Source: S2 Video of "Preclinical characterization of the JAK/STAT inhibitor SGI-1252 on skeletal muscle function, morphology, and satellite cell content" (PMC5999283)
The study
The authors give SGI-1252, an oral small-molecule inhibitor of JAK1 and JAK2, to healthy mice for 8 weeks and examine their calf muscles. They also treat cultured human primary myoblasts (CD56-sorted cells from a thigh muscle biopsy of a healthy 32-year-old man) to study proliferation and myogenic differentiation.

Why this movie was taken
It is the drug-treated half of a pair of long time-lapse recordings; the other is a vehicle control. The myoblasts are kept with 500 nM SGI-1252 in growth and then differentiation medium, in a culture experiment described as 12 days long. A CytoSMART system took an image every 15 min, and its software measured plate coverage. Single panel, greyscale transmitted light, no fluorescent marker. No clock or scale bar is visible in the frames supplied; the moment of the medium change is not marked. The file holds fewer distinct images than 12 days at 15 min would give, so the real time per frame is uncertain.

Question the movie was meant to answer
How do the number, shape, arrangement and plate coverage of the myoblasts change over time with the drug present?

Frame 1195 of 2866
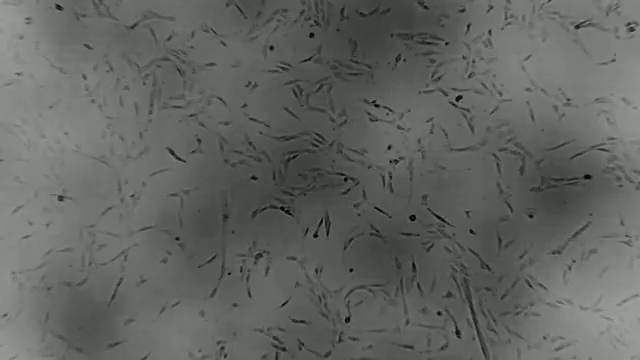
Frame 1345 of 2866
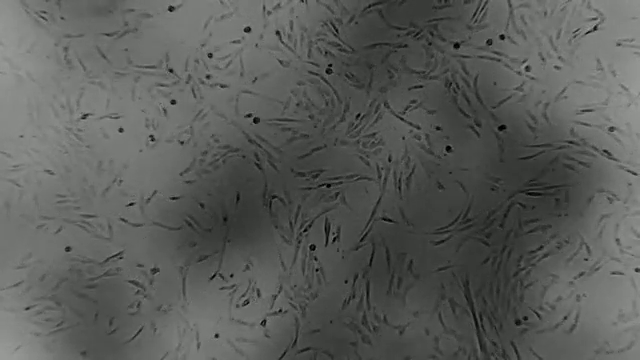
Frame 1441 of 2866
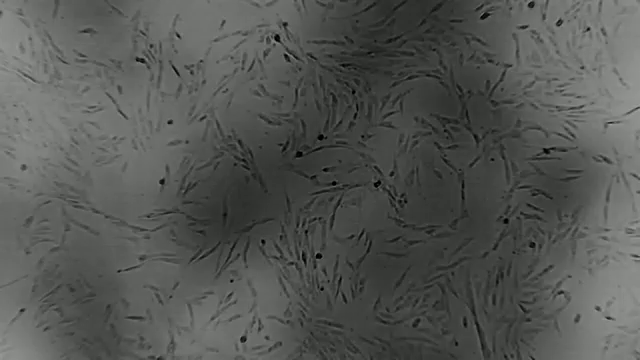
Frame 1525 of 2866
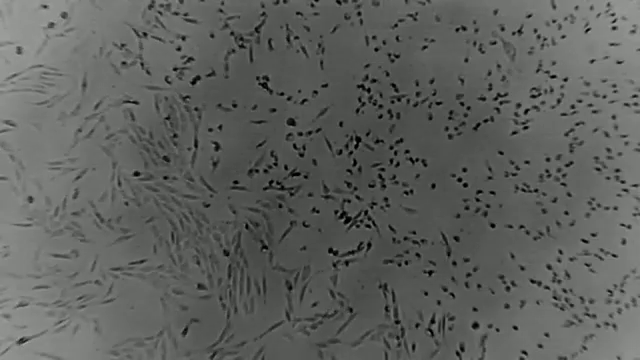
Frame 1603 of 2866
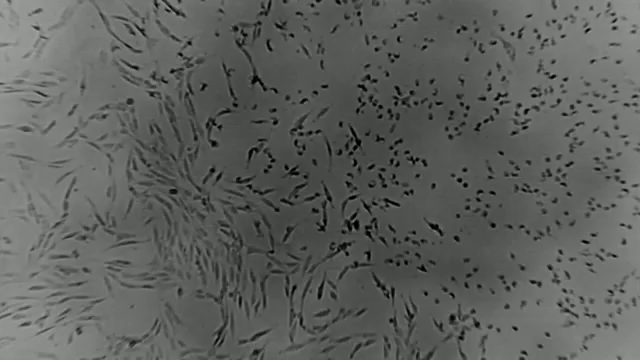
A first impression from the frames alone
Graded, in-place collapse of part of a myoblast field, with a distinct border. Frames: just after the field change, cells over the centre and right shrink in place into compact dark bodies, while the left-hand spindles stay spread. The injury looks graded: border and central bodies are larger and darker, and a few later lengthen, while far-right bodies are smaller and never recover. Established: brief drying or osmotic shock can injure cells regionally, whereas a dissolved drug should bathe the whole plate. Inference: a gradient of exposure at handling, such as a retreating liquid edge, fits best. JAK inhibition could have lowered tolerance, because STAT3 supports survival after stress in many cells. No such zone was reported in the vehicle field at the matching time.

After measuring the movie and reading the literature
A handling injury killed part of the culture
In one recorded well, at the medium change when the drug was first added, human muscle precursor cells in part of the image shrank where they stood and most stayed collapsed, while neighbours across a clear border kept moving; a local handling accident, perhaps brief drying, explains this best, though its cause was not tested.

First, what cannot be settled: there is one event in one drug well, no viability dye and no record of the liquid. The collapse is seen; death and its cause are inferred.

The collapse itself is real. The stage jump between frames 1441 and 1446 is partial, so the two views overlap. Aligned, the earlier spindles become rows of dark compact bodies. Of 214 such bodies in the shared region at 1456, 125 lie within 4 pixels of an earlier cell (58%, control 30%); only 43 of 381 objects looked like that before. Shrinkage is under way at 1446 and nearly finished by 1456-1461, about an hour if the file spans 12 days.

The injured area has a border. About 42% of the field becomes nearly motionless. Of bodies on the right, 70% keep their place to frame 1801 and 56% to 2141 (controls 20-22%). In the edge band, long objects rise from 26 to 67 of 159; deeper inside, from 19 of 378 to 42 of 352. Partial recovery at the edge is likely, but immigration was not ruled out, and 'never recover' is too strong. The proposed smooth gradient is mostly a step: inside the zone size hardly depends on depth until the last, shaded frames, and paleness at far right was largely there beforehand.

A dissolved drug should reach both sides of the border. Onset at an exchange, the border and the preserved cell pattern favour a local handling injury. Drying is my first guess; a local chemical bolus fits nearly as well. Reported drying deaths took 20-25 minutes, which counts against drying. No such zone followed 4 of 4 vehicle handling jumps, but with one well per arm this cannot incriminate the drug.

Fig 6C corrects one premise: drug was added at about 145 hours, at this very event. Cells had not been living under JAK inhibition, so a long-prepared loss of tolerance is unlikely. Acute sensitisation remains possible.

The injury does touch the published coverage curve. From frame 1456 to 2146 my proxy shows the surviving left third rising 67 to 89 while the injured right third falls 76 to 69, at every threshold tried in direction. But the surviving third gains less than vehicle (+22 against +40), its counts rise less (+30% against +90%), and the later uninjured drug field is also flat, 78 to 82. So the injury lowers and confounds that stretch of curve without explaining the whole difference. No text that I read mentions it. It is best filed as a handling artefact.

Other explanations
(1) Local chemical bolus (concentrated drug or solvent, ethanol, wrong-osmolarity liquid) on one side: fits border, speed, timing and drug well only; methods describe medium 'with or without SGI-1252', suggesting but not stating premixing. About 18%; not separable from drying here.
(2) Uniform acute SGI-1252 toxicity, with or without serum reduction: fits timing and the vehicle's 0 of 4; against it, the surviving sheet in the same image and the paper's statement that 500 nM kept normal viability. About 5%.
(3) JAK inhibition lowered tolerance: Fig 6C places drug addition at about 145 h, this same event, so no prior exposure; only incoming drug could contribute. About 6%, as contributor.
(4) Pipette jet or scratch: should detach cells or leave tracks; bodies stayed in their old pattern. About 3%.
(5) Jump to an area already dead, or display/focus artefact: against it, overlap with spindle cells at 1441 and further shrinkage 1446-1456. Under 2%.

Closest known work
Nearest opened: PMC3185024 (passages): corneal epithelial line, medium aspirated, dish left open; cell death after 20-25 min. Same: drying injury after aspiration. Different: cell type, whole-dish viability, no border, no live imaging. PMC4068125 (passages): cultured corneal cells lose viability over 5-45 min drying, mostly without active caspase 3; endpoint assays. PMC5999283 (source, opened): shows the video and the Fig 6C step, not the zone. PMC3063215 (opened; search terms hit only references) and PMC6862063 (abstract listing only): JAK/STAT in human myogenesis, no handling injury seen. Searches 20, 22, 25, 33 found no partial-field injury border in time-lapse myoblasts, but a handling accident is not biology and few would publish it. Left as new: only that this published recording contains one.

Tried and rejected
My earlier statement that the surviving drug sheet grew as much as vehicle (both +22) is withdrawn: it used vehicle frame 1446, before that field jumped again at 1451; from 1456 vehicle gains +40. Earlier 'dead cells do not lengthen' narrowed: 42 of 352 objects inside are long at 2091, against 19 of 378. Fixed-threshold area by column replaced by half-maximum bodies because of vignetting and shade. Continuous gradient inside the zone mostly absent. Centre-to-right front: right lags slightly at 1446, but 30 min sampling cannot establish it. Persistence at 2141 of 34% came from too small an alignment search; 56% with a wider one. Footprint loss on the live side 1441 to 1446 (46 to 20%) is attributed to condensation shade and not used. Field 2156 could not be registered to 2146 (NCC 0.14), so the zone's later fate and even its being the same well position are unknown. Could not run: viability, osmolarity, pSTAT3, replicate wells.

